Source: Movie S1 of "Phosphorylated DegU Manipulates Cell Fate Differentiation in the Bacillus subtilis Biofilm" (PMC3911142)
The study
The authors use genetics, flow cytometry and live single-cell microscopy to ask how the response regulator DegU, in its phosphorylated form, affects transcription of the operons needed to make the biofilm matrix in Bacillus subtilis.

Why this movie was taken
It follows the wild-type reporter strain (NRS2394, strain NCIB3610 carrying PtapA-gfp) as a microcolony grows on a thin pad of 15% MSgg medium with agarose at 30°C. No inducer or mutation of degU is involved. Single panel: grey is differential interference contrast (DIC), showing the cells; green is GFP made from the promoter of the tapA operon, which is responsible for the matrix protein TasA, so green reports transcription from that promoter. Wide-field microscope, 60x lens. Images were taken every 15 min; the legend gives 24 frames covering 6 hours, played in 9 s. No clock is printed; the file may repeat or blend frames. Scale bar 30 µm.

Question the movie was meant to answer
As the microcolony grows, which cells express the tapA reporter, and does this change over time?

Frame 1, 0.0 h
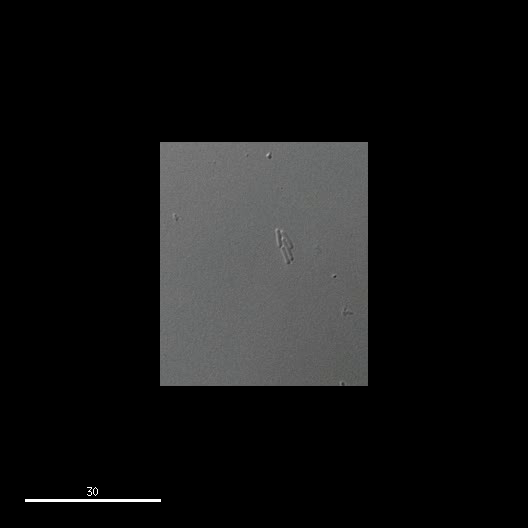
The founders of this microcolony are about four *Bacillus subtilis* rods, each roughly 4 µm long. They lie side by side and slightly staggered, as sister cells often do when they slide past one another after division, so they probably descend from one recent ancestor. None shows detectable PtapA-gfp signal, so the tapA promoter is silent or too weakly active to see at this stage.

That promoter drives the tapA-sipW-tasA operon, whose products build the TasA protein fibres that help bind biofilm cells together. From other work, SinR holds the operon off in most cells. When phosphorylated Spo0A rises enough to induce SinI, SinI binds SinR and lifts the repression, and SlrR helps to lock in the matrix-producing state. Because this circuit behaves like a switch, genetically identical cells can differ, and only some make matrix that the whole community shares. Phosphorylated DegU is the further input the study examines; this unperturbed wild type supplies the baseline.

As the cells grow on the dilute MSgg pad, the movie can show which lineages switch on and whether they stay on. GFP is usually stable, so a cell's brightness reflects its recent transcription history, diluted by growth, rather than instantaneous promoter activity.

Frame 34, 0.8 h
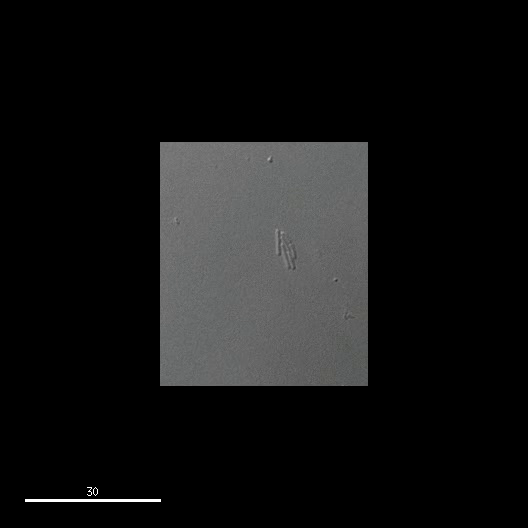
The cells are growing, and the first divisions already appear. All lengthen along their long axes while keeping a constant width; the outermost rod goes from about 4 to 5.5 µm in 45 min, and the change is gradual. If that rate is typical, mass doubles roughly every 1.5 h, plausible for dilute MSgg at 30 °C. In *B. subtilis*, such elongation comes from new peptidoglycan inserted into the side wall by MreB-guided synthesis, with turgor stretching the wall.

A pair of facing poles appears near the middle of the rod on the opposite flank by 0.25 h, and another in its inner neighbour by 0.5 h; both rods looked unbroken at the start. These two founders have therefore probably divided, making about six cells, and the founders are not all at the same point in their cycle. The daughters stay end to end. The outer rod, still unbroken, swings slightly away from its neighbours at one end while staying close at the other, probably because the lengthening cells push on one another under the pad.

No PtapA-gfp signal appears in any cell, so growth and division alone have not switched the operon on. SinR repression probably still holds here, but weak transcription below detection remains possible.

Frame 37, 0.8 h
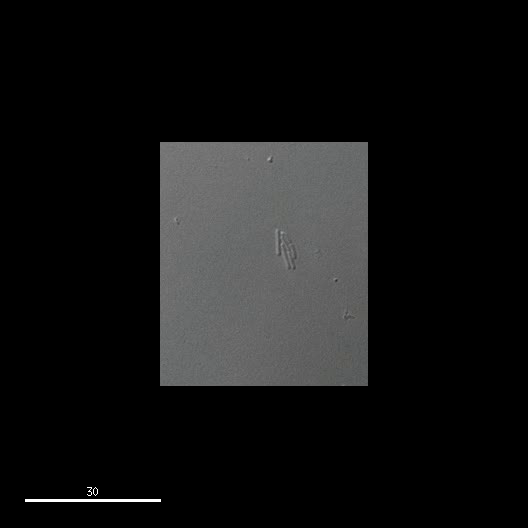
The microcolony shows no measurable growth, division or rearrangement over this interval: every rod keeps its length and its place beside its neighbours. The two views carry the same time and are probably the same 15-min exposure repeated in the file, so the stillness does not mean that growth has paused. At the rate estimated earlier, a 5.5 µm rod would gain only about 0.04 µm per minute, too little to see over so short a time.

No cell shows PtapA-gfp signal, which leaves the earlier reading unchanged: tapA transcription is off or below detection in all of these cells. Because this is probably not a new time point, it adds no independent evidence that SinR repression is holding.

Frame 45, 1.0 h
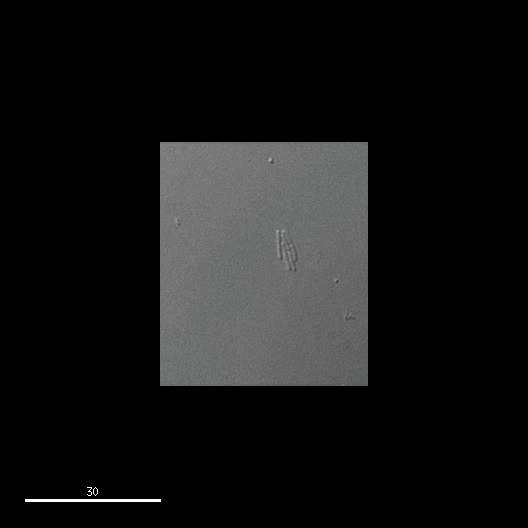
The cells keep elongating at a steady pace. The outermost rod goes from about 5.7 to 6.5 µm in roughly 15 min, which matches the doubling time of about 1.5 h estimated earlier and supports near-exponential wall growth without a pause. Its neighbour's upper pole now reaches level with the outer rod's pole, so that cell has probably lengthened or slid along it.

The outer rod also tilts back slightly toward the axis of the others, partly reversing its earlier swing. Probably, growing rods held under the pad push along one another's sides and turn into line. No clear new separation is visible. At this length the outer rod may already have formed a septum, since *B. subtilis* daughters often stay joined after the cross-wall closes, but DIC does not resolve one here.

No PtapA-gfp signal appears in any cell, so this further growth has still not brought tapA transcription to a detectable level.

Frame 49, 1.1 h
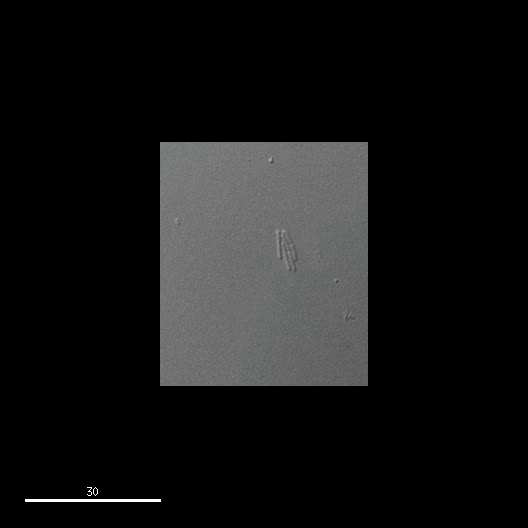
The microcolony does not visibly change over this interval. The outermost rod stays at about 6.5 µm, and its slanted neighbours keep their lengths and stagger. The views repeat one 15-min exposure, so the stillness is no evidence of a growth pause.

Small bright points partway along the slanted rods stay in place. Two of them, in the flank rod opposite the outer one and in its inner neighbour, formed within rods that were unbroken at the start, so they are probably the new poles of daughters that lie end to end. The others, near the upper ends of the inner rods, are the staggered poles of whole cells. About six cells are therefore present, though DIC cannot show whether sister cells are still joined by wall.

No cell shows PtapA-gfp signal. The tapA promoter therefore remains off or below detection in all of them, with no sign yet of the cells diverging into matrix producers and non-producers.

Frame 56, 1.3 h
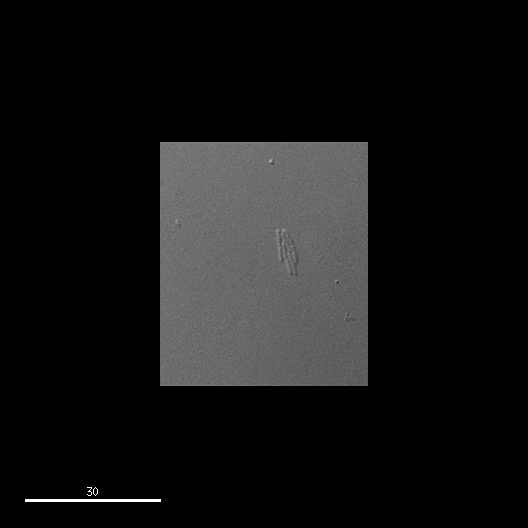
The rods keep elongating without a pause, and the outermost one now joins its neighbours in showing a division site. It has grown from about 6.6 to 7.5 µm, while the whole bundle has lengthened by a similar fraction, from roughly 9.6 to 10.7 µm. Growth is therefore shared across the cells and still fits a doubling time near 1.5 h.

A faint break has appeared near the middle of the outer rod, which looked smooth before, whereas the opposite flank rod and its inner neighbour were already broken by 0.5 h. It probably marks a septum: in *B. subtilis*, FtsZ assembles at midcell, guided by the Min system and nucleoid occlusion, and directs cross-wall synthesis. The delay of most of an hour between founders shows that they do not divide in step. The two halves remain in line and attached, so separation by wall-cutting autolysins has not visibly occurred. Because the mark is near the limit of DIC resolution, it remains tentative.

No cell shows PtapA-gfp signal, so tapA expression remains undetectable as a new generation forms.

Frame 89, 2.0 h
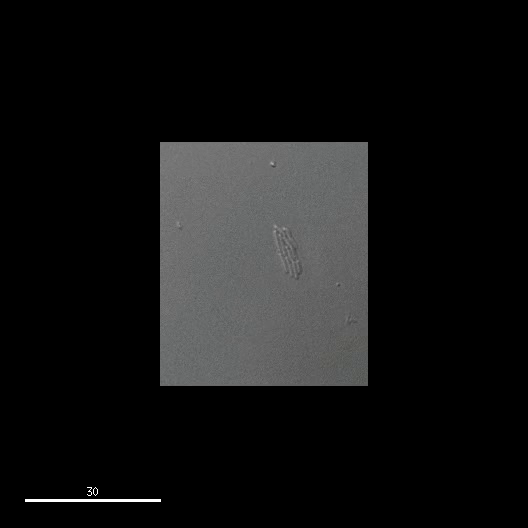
The microcolony keeps growing and is packing into a more compact, parallel raft instead of a long chain. The outermost file lengthens from about 7.3 to 10.2 µm in 45 min, matching the doubling time estimated earlier. Over the same period the whole bundle gains only about 15% in length, because the outer file and the file on the opposite flank extend alongside the central cells, filling the earlier stagger. The outer file also swings into line with the others, probably through side-to-side contact and friction as the cells lengthen under the pad. Between 1.5 and 1.75 h one inner rod's pole slides out past the outer file's pole, so growing neighbours do slip along one another and are not fixed in place.

More breaks now interrupt the files, including the one near the middle of the outer file, which has become clearer. That file is probably now two or more cells of about 5 µm, still joined end to end, though DIC cannot give an exact count.

No cell shows PtapA-gfp signal above background. Two hours of growth, with division, have not brought tapA expression to a detectable level.

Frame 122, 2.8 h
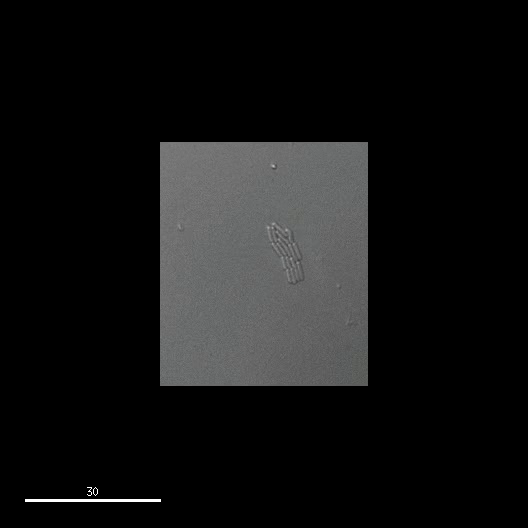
The cells are now dividing into short, separate rods, and their continued growth is buckling the parallel raft. Constrictions cut the files into rods of roughly 3.5 to 4 µm, about 12 to 16 in all. This confirms that the earlier faint breaks were probably division sites, although daughters still lie end to end and may remain joined by wall. From about four founders, that number fits the estimated 1.5 h doubling time.

The raft lengthens only from about 13 to 14 µm but broadens, most of all at one end, where rods fan apart and one lies obliquely between its neighbours. The files also bend near the middle, with kinks where cells meet end to end. Probably elongating rods, held back by pad friction and adhesion to neighbours, build up axial compression that they relieve by pivoting at these junctions.

No cell shows PtapA-gfp signal above background, so two generations or so have passed without detectable tapA expression in any lineage.

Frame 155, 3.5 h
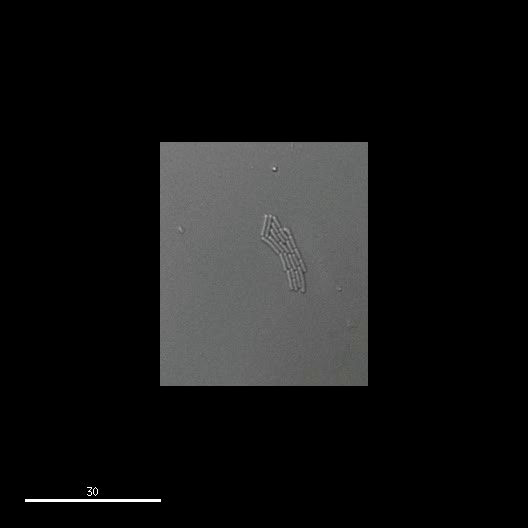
The cells keep elongating and a new round of division begins unevenly, while the strain folds the raft at the junctions between cells. Along one flank file, followed round its bends, the four or so rods lengthen together from about 13 to 18 µm in 45 min without a clear new break, so growth still fits the 1.5 h doubling time. Elsewhere, breaks appear in the oblique rods of the fanned end, in the opposite flank file and in an inner file by 3.5 h, taking the count from about 16 to about 24. Cells in different files are therefore out of step by at least a quarter of an hour or more.

At the fanned end, a side-by-side pair swings steadily, sharpening the kink with the next cells from about 15° to 55°, while a wedge opens between the pair and the oblique rods. The poles stay together at the kink, suggesting that daughters remain linked by septal wall, which acts as a hinge; adhesion or confinement could also hold them. On the opposite flank, one rod's end curves against its neighbour, and at the far end that file now juts past the others, probably having slid as it grew.

No cell shows PtapA-gfp signal above background, so this mechanical rearrangement occurs without detectable tapA expression.

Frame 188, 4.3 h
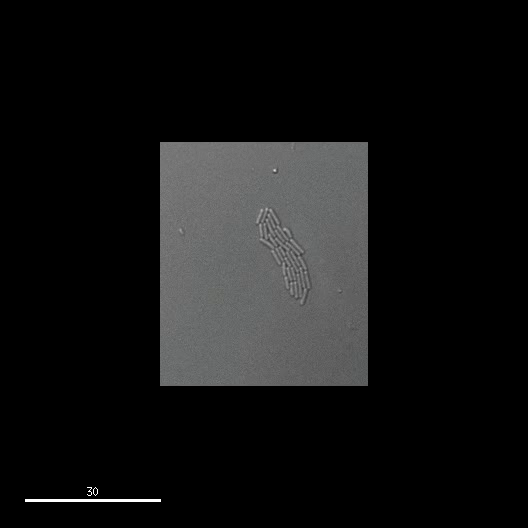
The round of division already under way in other files now reaches the side-by-side pair and the far end, turning long rods into short daughters. In that pair, at the fanned end, each rod of about 5 µm shows a mid-cell break at 3.75 h that becomes clear by about 4.0 h, leaving daughters near 3 µm. The two divide within the same 15 min, which suggests a similar age and growth history, but some waist and flank rods have divided earlier or are still long, so the colony as a whole is not in step. About 32 rods are now present, up from about 24, close to the three doublings expected at 1.5 h each.

New junctions give the files more places to bend. The last cell of one flank file swings obliquely around its neighbour's pole soon after about 3.9 h, and later the outermost daughter of the fanned pair tilts against its sister. The colony lengthens only from about 19 to 23 µm, less than its mass gain, as cells wedge sideways and fill the gap beside the pair.

No cell shows PtapA-gfp signal, so neither this division nor the growing neighbourhood has brought tapA transcription to a detectable level.

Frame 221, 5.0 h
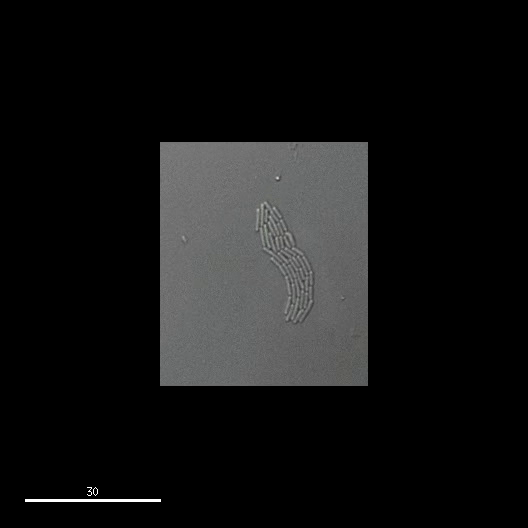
A few cells in the fanned half now begin to show tapA transcription. By just before 5.0 h a faint PtapA-gfp signal lies over the inner daughters of the former side-by-side pair, peaking at about three times the highest colour variation in the empty pad, while the waist shows nothing above background. Nothing comparable was present up to about 4.7 h. Near the opposite end the signal is still no stronger than the background variation. The two inner daughters are sisters, produced when the inner rod of the pair divided at about 3.75 h, so SinR repression has probably eased in related cells together. GFP must fold and accumulate, so transcription would have begun earlier. The colour is too coarse to say whether the cells touching them also carry a little.

Meanwhile, most cells elongate: the outer rod at the fanned end goes from about 3.6 to 5.2 µm, as a 1.5 h doubling time predicts. At the opposite end, the tilt first seen in one flank cell spreads, so that by about 4.8 h its neighbours' end cells lie parallel to it, and the files then bow into an arc. Contact between growing rods probably transmits this turn. The kink at the waist also sharpens, a sign that growth strain is still being relieved at cell junctions.

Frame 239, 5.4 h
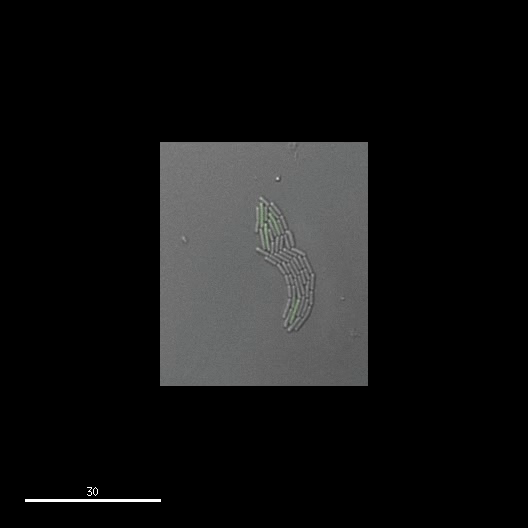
Some cells have now clearly switched on tapA transcription while most have not, so the microcolony has split into visible expressers and non-expressers. About half a dozen rods in the fanned end carry PtapA-gfp signal. Among the four daughters of the former side-by-side pair, it is strongest in the two sisters from the inner rod; the daughters of the outer rod carry about half as much, some of it probably glow from their neighbours. Near the opposite end, one rod in an inner file becomes detectable by 5.2 h, with fainter signal beside it. Both groups are already plain in the 5.0 h exposure, so they crossed detection within about 15 min of each other, and both are brighter in the next exposure. Cells through the waist and middle stay dark.

Expressers touch dark neighbours, and the two groups are centred about 20 µm apart with dark cells between them. This favours a switch inside each cell, probably SinI relieving SinR repression, over a cue spreading through contact. That two sisters are the brightest of the four fits relatives inheriting a similar regulatory state, although they also share a neighbourhood.

Growth continues: the colony lengthens by about a tenth, to about 30 µm, and one waist rod is pushed outward past the flank as the kink sharpens.

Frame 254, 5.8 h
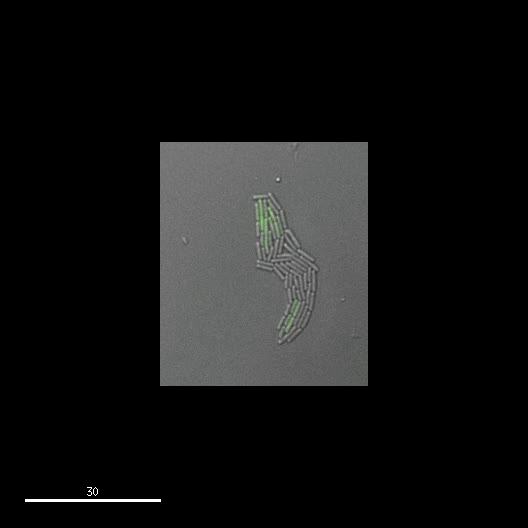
The cells that switched on tapA transcription are staying on and accumulating more PtapA-gfp product, so the split between expressers and non-expressers is sharpening. Mean signal in both groups roughly doubles by 5.8 h. Growth should dilute existing GFP by about a fifth over this interval, so the gain probably means continued transcription, although GFP maturing from earlier transcripts could add to it. Near the opposite end, the single bright rod divides, leaving two bright daughters end to end in the same file; a bright rod in the slanted file of the fanned half also divides into two bright daughters. Both daughters receive their mother's GFP at division, but their further brightening suggests that they also keep the promoter active. Many neighbours show little or no signal, and the waist stays dark, which again favours a switch inside each cell.

Meanwhile, growth extends the colony from about 30 to 33 µm and folds the waist further. Rods there swing crosswise and a small gap opens between them, while the end cell of the fanned half pivots across its neighbours' poles. Pole junctions probably still act as hinges.

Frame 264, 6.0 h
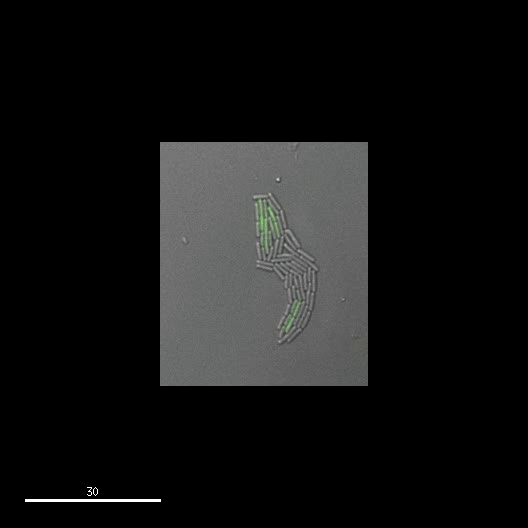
The microcolony does not visibly change over this last interval: every rod keeps its length, its angle at the waist and its place beside its neighbours. At a 1.5 h doubling time, 12 min of growth should add roughly a tenth to each cell, so these views are repeats of the final exposure, taken at 5.75 h, and not evidence that growth has stopped. The same cells carry PtapA-gfp signal; a slight further brightening within a repeated exposure is a video effect and says nothing new about promoter activity.

The wild type therefore ends with tapA expression in a minority of cells, in the fanned half and in inner files near the opposite end, while most of the colony stays dark. Expression became visible only at about 5 h, and no clear expresser has since switched off. That expressers' daughters stayed bright fits a heritable, switch-like release from SinR repression, although stable GFP passed on at division could hide a recent shut-off. This movie alone cannot show how phosphorylated DegU affects that choice.

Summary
About four *B. subtilis* rods grow into a microcolony of roughly 60 cells in 24 exposures, the last at 5.75 h, and a minority switch on the matrix operon late. The rods elongate steadily from the start, with a doubling time near 1.5 h: about 16 rods at 2.75 h, 24 at 3.5 h and 32 at 4.25 h. Division is staggered: two founders show new poles by 0.25 to 0.5 h and the outer one only at 1.25 h, and a later round spreads over roughly 3.25 to 4.25 h. Because daughters stay end to end, growth strain bends the raft at cell junctions, and by the end it has folded into a waist of crosswise rods.

No PtapA-gfp signal is detectable until about 4.75 h. It is then faint in the fanned half, plain there and near the opposite end in the 5.0 h exposure, and stronger in each later one. From other work, phosphorylated Spo0A induces SinI, which relieves SinR repression of tapA through a network that can be bistable [PMC10134886]. That switch probably explains why only some cells respond, but none of these regulators is seen here.

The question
The movie answers this clearly in outline and partly in detail. Expression changes over time and differs between cells: none is detectable up to 4.5 h, both groups are visible in the 5.0 h exposure, and by the last exposure roughly ten rods are bright while most, including those at the waist, are dark. No clear expresser visibly turns off. Exact onset is uncertain because early signal is weak, the video's colour is coarse and GFP takes time to accumulate. A two-state PtapA pattern was also seen in microcolonies with another reporter [PMC3917226], and in a microfluidic study some cells later switched tapA off again [PMC6123443]. One microcolony, followed for less than an hour after onset, cannot give the usual expressing fraction, show whether the state is stable, or reveal DegU's role.

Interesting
Two groups centred about 20 µm apart, with dark cells between them, become visible within about 15 min of each other. Expression also follows kinship in part: among the four daughters of the fanned end's side-by-side pair, the two sisters from the inner rod are the brightest, and bright rods in both groups divide into bright daughters. Relatives may have inherited a state close to switching, or a shared change in conditions may have set the timing. Confidence is moderate, because daughters also inherit GFP and share a neighbourhood; lineage tracking across many colonies, with a Spo0A-activity reporter, would separate these.

In the last exposure the bright cells lie mainly in inner files, with dark or dim cells along most of the edge. This could reflect local oxygen, nutrients or pressure, or just ancestry. Confidence is low; compare position with kinship across colonies, or change oxygen supply.

Bright cells stay in fairly straight files, while dark waist cells fold. In other work, SlrR with SinR represses autolysin genes and promotes chaining, so expressers may stay better joined. Confidence is low, since folding preceded expression; membrane dye and an autolysin reporter, or a *slrR* mutant, would test it.

